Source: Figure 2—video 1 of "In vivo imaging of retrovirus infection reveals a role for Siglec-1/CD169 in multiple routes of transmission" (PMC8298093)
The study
The authors build luminescent reporter versions of Friend murine leukemia virus (MLV), a mouse retrovirus, and use whole-body bioluminescence imaging to follow separate stages of infection in living mice after delivery by different routes.

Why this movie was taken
It follows incoming virus particles after blood-borne delivery. An anaesthetised mouse (strain not stated for this movie) was given furimazine, the luciferase substrate, then injected retroorbitally (behind the eye, into the blood) with 1 × 10^5 infectious units of MLV Env-Nluc, whose envelope protein carries nanoluciferase. Light comes from the tagged particles where substrate is present; it does not report infection of cells. Single panel: a greyscale photograph of the body with luminescence overlaid in false colour, from blue/violet (low, about 1.1 × 10^5) to red (high, about 3.2 × 10^5 p/s/cm²/sr). No length scale. Imaging began 30 s after injection; the caption gives 1 min intervals. The printed clock (min:s) runs from 0:30 to 10:30. The file has 47 frames but only about 7 distinct images.

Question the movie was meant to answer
Where in the body is the virus-particle signal after injection into the blood, and does its position or strength change with time?

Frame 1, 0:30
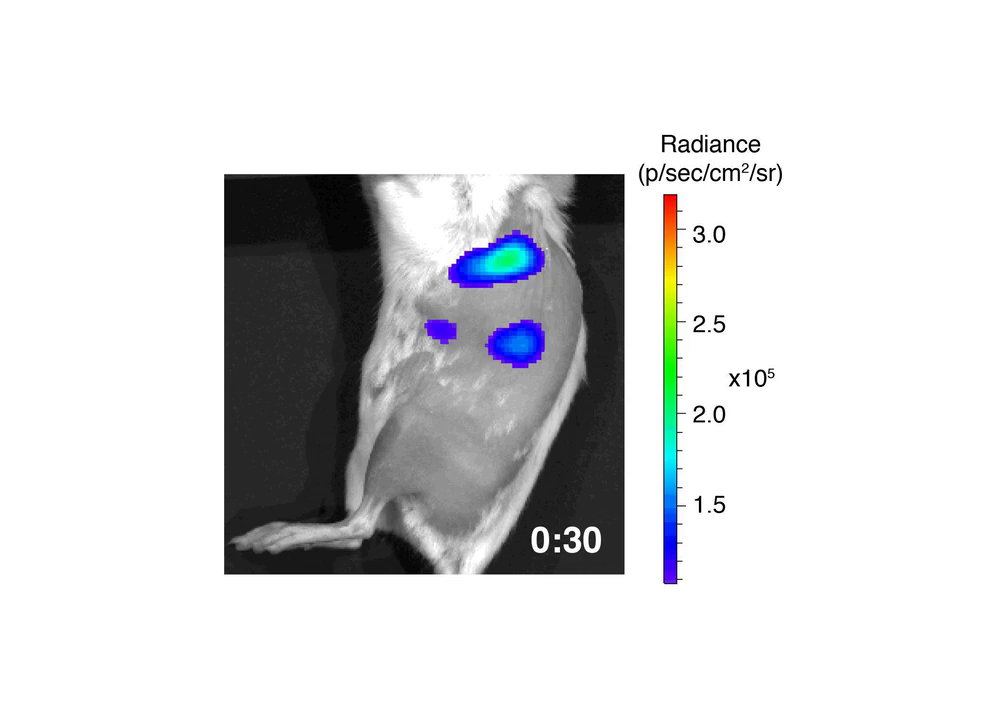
The system is a mouse's circulation and the organs that filter its blood, challenged with MLV particles whose envelope carries nanoluciferase. Virus injected behind the eye enters the venous blood, passes through the heart and lungs, and can reach the abdominal organs within seconds. In other work, CD169-positive macrophages of the spleen's marginal zone capture blood-borne murine retroviruses (PMC6331384), while HIV-like particles are removed mostly by liver sinusoidal endothelium, with Kupffer cells taking a smaller share (PMC5256111). The experiment asks where these particles collect and whether the pattern holds. Light requires tagged envelope and furimazine together, so it reports particle-associated enzyme, not infection.

By 30 seconds, blood flow has already carried enough virus to the trunk to give three separate sources through what appears to be the left flank. The strongest, about 2.1 × 10⁵, is an elongated band near the lower ribs; a rounder patch lies farther toward the tail (about 1.5 × 10⁵), and a faint one lies toward the belly. Spleen probably accounts for one of the two stronger sources, but liver, lung base or kidney could contribute, and surface light cannot settle this. Nor can one frame separate captured virus from virus still in blood-rich tissue. Tissue without signal is merely below the display threshold, not virus-free.

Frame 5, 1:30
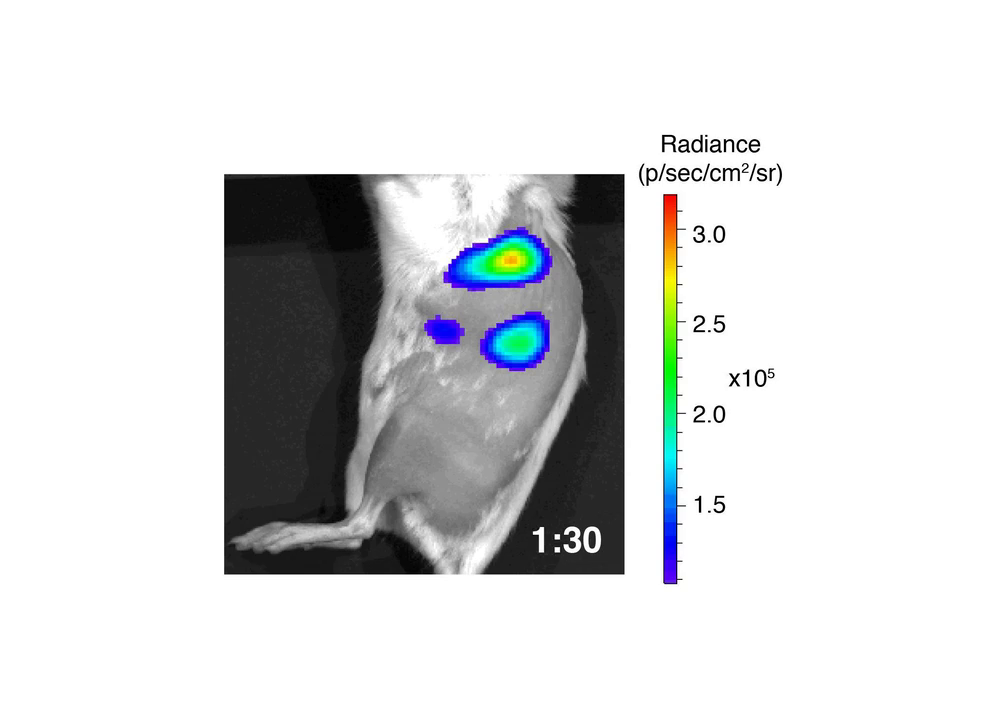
The tissues holding the virus give off more light over this minute, in the same three places, which is what progressive capture from recirculating blood would produce. Mouse blood completes a circuit in well under a minute, so particles missed on one pass return to the sinuses several times. The source near the lower ribs climbs from about 2.1 to 2.8 × 10⁵ and the one toward the tail from about 1.5 to 2.1 × 10⁵, while the faint belly-side source brightens slightly. Their broader outlines mostly reflect more light clearing the display threshold, not virus spreading through tissue.

A first-pass bolus washing through should have faded by now, so retention becomes more likely. However, the two strong sources rise by a similar fraction, roughly a third to two fifths, so a shared cause is also plausible: furimazine may still be reaching the tissues and making the same particles brighter. Capture and substrate supply could both contribute, and the organs remain unidentified.

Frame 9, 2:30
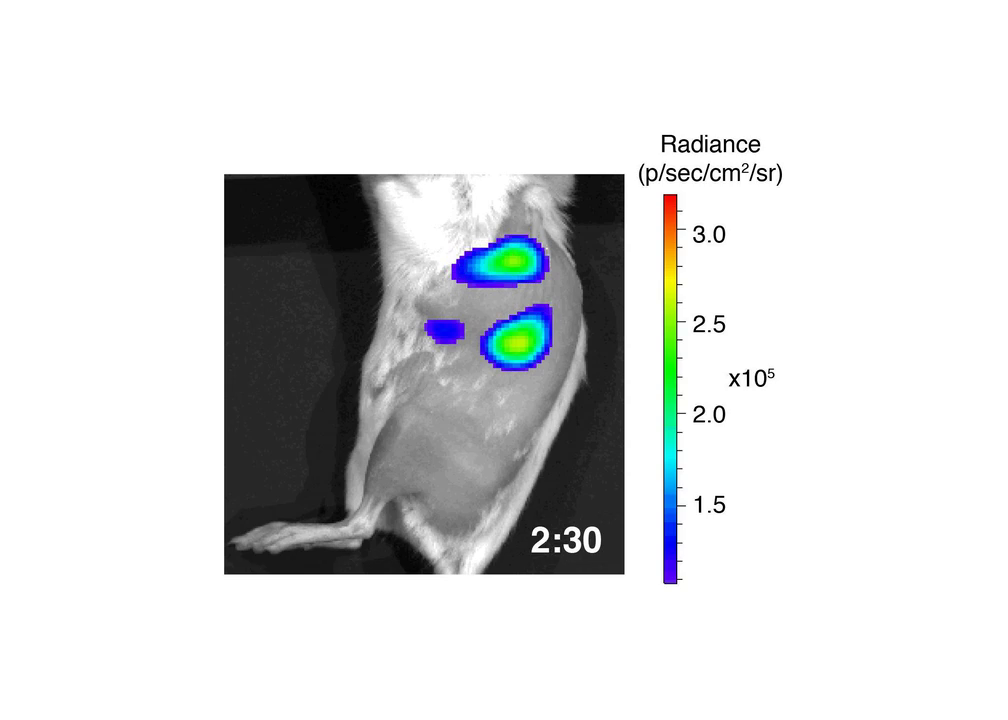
The two main virus-holding tissues now part ways, so local handling of particles, or local substrate levels, must differ between them. The source near the lower ribs dims from about 2.8 to 2.4 × 10⁵, while the one toward the tail climbs from about 2.1 to 2.5 × 10⁵ and becomes roughly its equal. The faint belly-side source holds steady. A body-wide rise in furimazine cannot by itself explain these opposite changes, which weakens the shared cause I proposed for the previous minute.

The tailward tissue is probably still capturing particles from recirculating blood, as splenic sinus macrophages would. The rib-level tissue may be releasing loosely held virus, losing its blood-borne share, or inactivating the enzyme after uptake; local substrate depletion would look the same. My earlier case for retention there is therefore weaker. Virus could pass between the two through blood, but no transfer is visible, and both sources stay in place.

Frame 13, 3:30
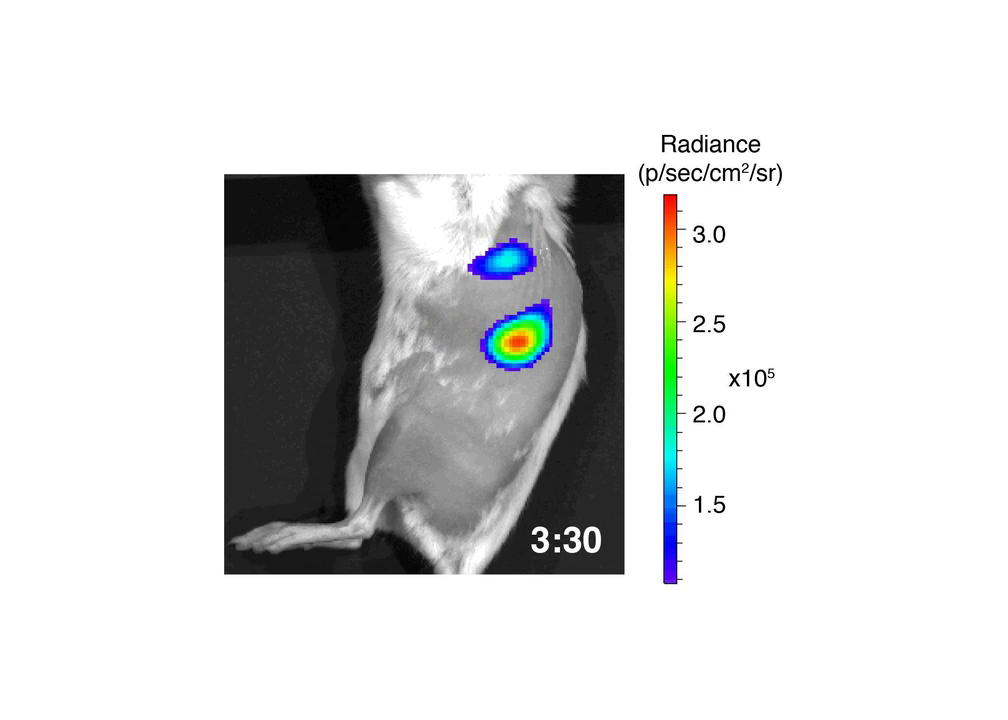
Virus-associated light is now concentrating in one tissue while the others lose it, as expected if a filtering organ keeps particles that elsewhere are only passing through or loosely held. The tailward source climbs from about 2.5 to 3.1 × 10⁵, while the rib-level one falls from about 2.4 to 1.8 × 10⁵ and the belly-side one drops below the display threshold. The tailward tissue brightens at its core without enlarging its outline, which fits accumulation within a compact organ.

This second minute of divergence makes the tailward source the better candidate for spleen, where sinus-lining macrophages probably bind particles on each pass. The rib-level tissue could be lung base or liver, with blood-borne virus clearing or captured envelope being degraded. Its loss alongside the tailward gain is compatible with redistribution through blood, but does not trace particles from one to the other. Unequal furimazine supply also remains possible.

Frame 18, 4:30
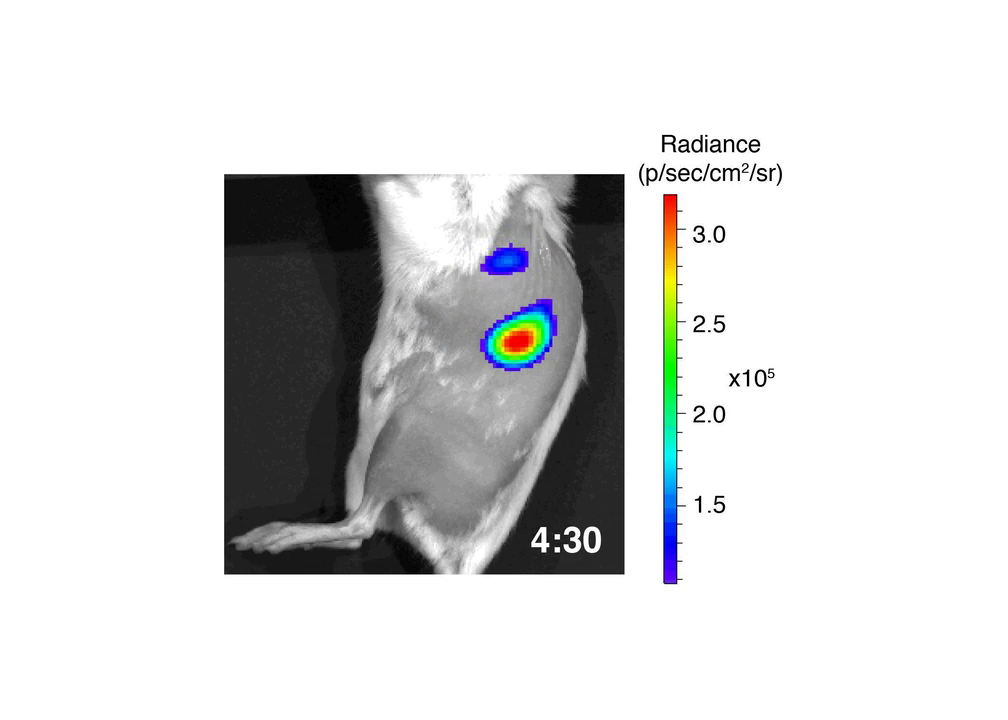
The tailward tissue is still gaining virus-associated light while the rib-level tissue keeps losing it, a third minute of the same divergence, so a sustained process is at work rather than a passing fluctuation. The rib-level peak drops from about 1.8 to 1.45 × 10⁵, roughly half its value at 1:30. Retrovirus particles in other mouse studies leave the blood over minutes, so this source may largely report a draining blood-borne pool, perhaps in lung or liver, although enzyme loss or failing furimazine supply there would look similar.

The tailward core now reaches the top of the scale, at least 3.2 × 10⁵, so its true peak, and whether capture is slowing, cannot be read. The surrounding bright zone has widened, which supports a continuing gain, and the outline extends only slightly toward the back. Its elongated shape suits a spleen along the left flank, where macrophages probably hold the particles. If blood supplies that gain, it should level off as the circulating pool empties.

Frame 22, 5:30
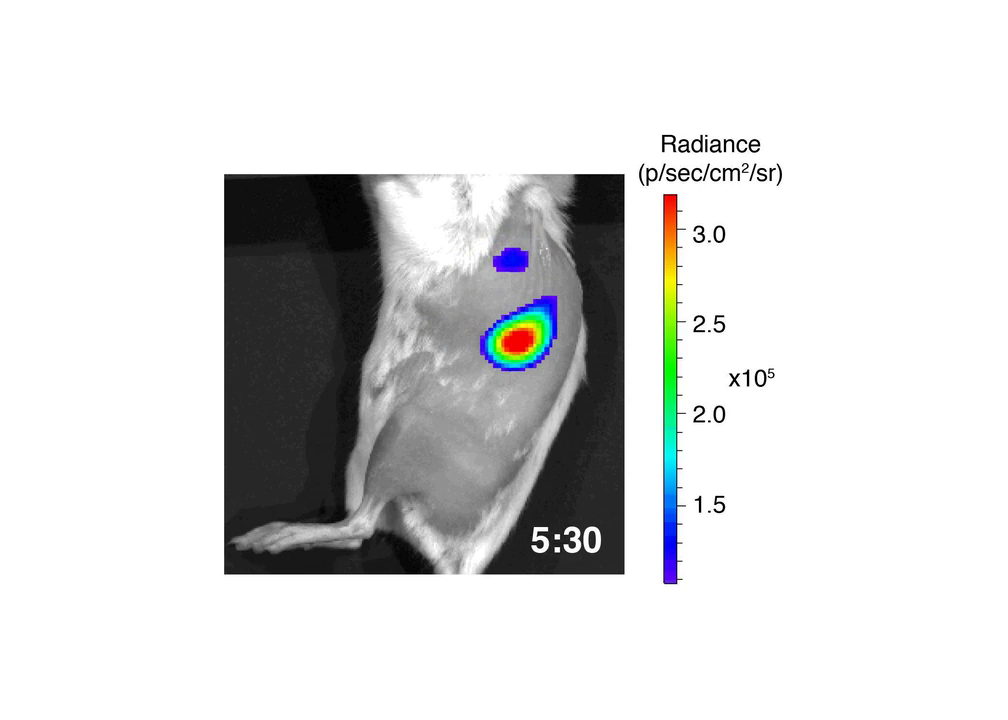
The rib-level tissue is still losing virus-associated light, but more slowly, while the tailward tissue keeps what it has and clearly gains more. The rib-level peak slips from about 1.45 to 1.3 × 10⁵, a drop of roughly 0.15 after losses of about 0.6 and 0.35 in the two preceding minutes. A slowing decline suits a blood-borne or loosely held pool that shrinks as particles are removed, although enzyme inactivation could follow the same course.

The tailward tissue's clipped core grows by about 70% in area, and the bright zone around it by about a fifth, while the outer margin extends only slightly. Capture there has therefore not visibly stopped, as expected if some virus still circulates. Clipping hides the peak, so whether the gain is levelling off as the blood supply empties remains uncertain. Body-wide furimazine exhaustion is unlikely, since this tissue would then dim too. Firm retention by splenic macrophages remains the best guess, with neither organ nor cell type shown directly.

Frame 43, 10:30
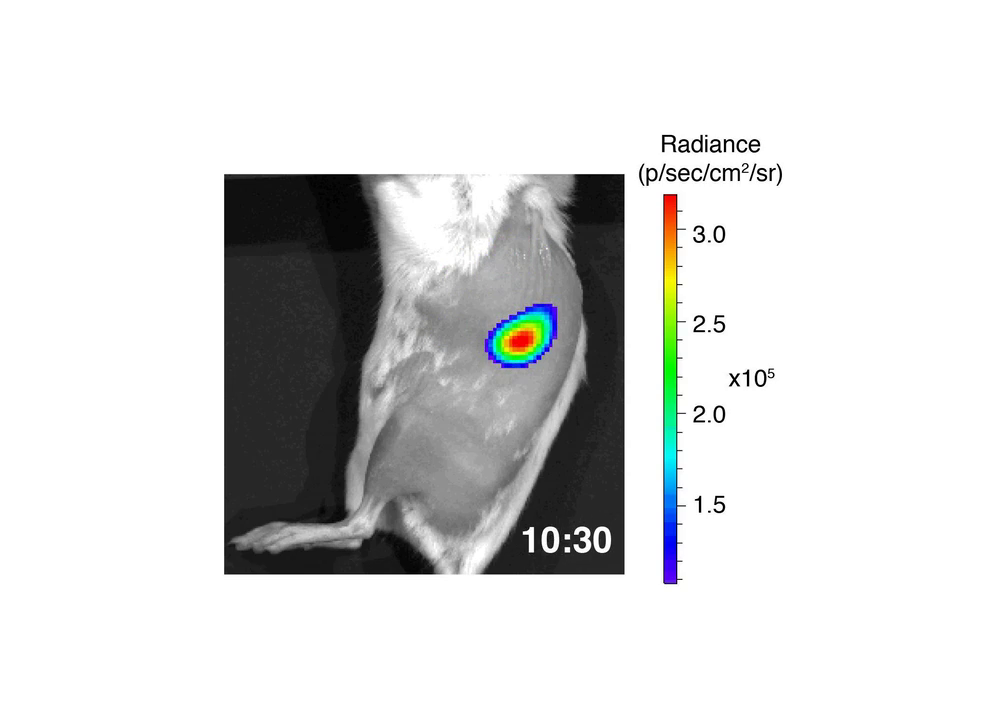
The mouse now holds detectable virus-associated light in one compact tissue, the tailward source, where gain has given way to a steady loss. That tissue still brightens a little until about 6:30, when its clipped core is largest, then dims every minute. By 10:30 the core is about two-thirds smaller in area than at 6:30 and the signal has fallen below its 4:30 level, while the outer margin shrinks by less than a fifth and its position holds. The rib-level tissue falls to a speck at the display threshold, about 1.1 × 10⁵, by 6:30 and is undetectable from 7:30, although some virus may remain there.

The tailward gain thus ends within about a minute of the rib-level source fading out, as expected if a shared blood-borne supply is largely spent and only captured particles remain, probably on macrophages of the spleen. The later decline needs another cause: falling furimazine is plausible again, although it cannot explain the earlier divergence, and envelope degradation after uptake or slow particle release could contribute. Sustained localisation is the firm result; the organ, the capturing cells and any later infection are not shown.

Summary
The movie follows how a mouse's blood-filtering organs handle MLV particles arriving in the circulation. Light needs tagged envelope and furimazine together, so it tracks particle-associated enzyme, not infection. By 0:30, blood flow has delivered detectable virus to three places in the left trunk: a rib-level tissue (strongest), a compact tailward tissue and a faint belly-side site. The two main sources brighten together until 1:30, as capture or arriving substrate would produce, then part ways. The rib-level tissue falls from about 2.8 × 10⁵ at 1:30 to 1.3 × 10⁵ at 5:30 and is undetectable from 7:30; the belly-side site drops below threshold by 3:30. The tailward tissue climbs from about 1.5 × 10⁵ at 0:30 to 3.1 × 10⁵ at 3:30, exceeds the scale from 4:30, is brightest around 6:30, then dims each minute. By 10:30 it alone is detectable, a little below its 4:30 level. Recirculating virus is probably trapped there, perhaps by splenic marginal-zone macrophages as known from other work (PMC6331384), while other tissues clear theirs.

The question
Particle signal appears in the left trunk within 30 s, first strongest near the lower ribs, then concentrated in one tailward tissue that probably is spleen. Both strength and distribution change: the two main sources are about equal at 2:30, the tailward one dominates at 3:30, and it alone remains from 7:30. The sources stay in place, so the balance shifts without visible travel between them. The movie answers the timing and pattern clearly but the anatomy only partly, because surface light cannot name organs or cells. Radiance is not a particle count, and clipping hides the tailward peak value from 4:30, though the size of the clipped core still shows its rise and fall. This is one animal without a substrate control.

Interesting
1. The two main tissues diverge after 1:30. Selective trapping beside transient pooling, for example in lung, is likely (moderate confidence), but unequal furimazine supply could contribute. For HIV-like particles in mice, liver took about 80% of the recovered dose and spleen under 2% (PMC5256111), so the brightest source here need not hold most of the virus. Serial blood sampling, organ imaging after dissection with fresh substrate, and viral RNA counts would separate these.

2. The tailward tissue stops gaining after about 6:30, soon after the rib-level source fades to threshold, then dims slowly yet stays bright at 10:30. An exhausted blood supply may end the gain, with particles still bound at macrophage surfaces; failing substrate, envelope degradation or release could cause the decline (low to moderate confidence). Redosing furimazine at 10 min would test substrate limits; macrophage depletion or CD169-deficient mice, with microscopy of the organ, would test the capturing cell.

3. The belly-side source disappears between 2:30 and 3:30, while the rib-level source is falling. Both may report one draining blood pool or parts of one organ, such as liver, but threshold loss makes this a guess (low confidence). Tomographic bioluminescence with a blood-pool tracer, and a free nanoluciferase control, could show whether they share anatomy and whether intact particles are needed.

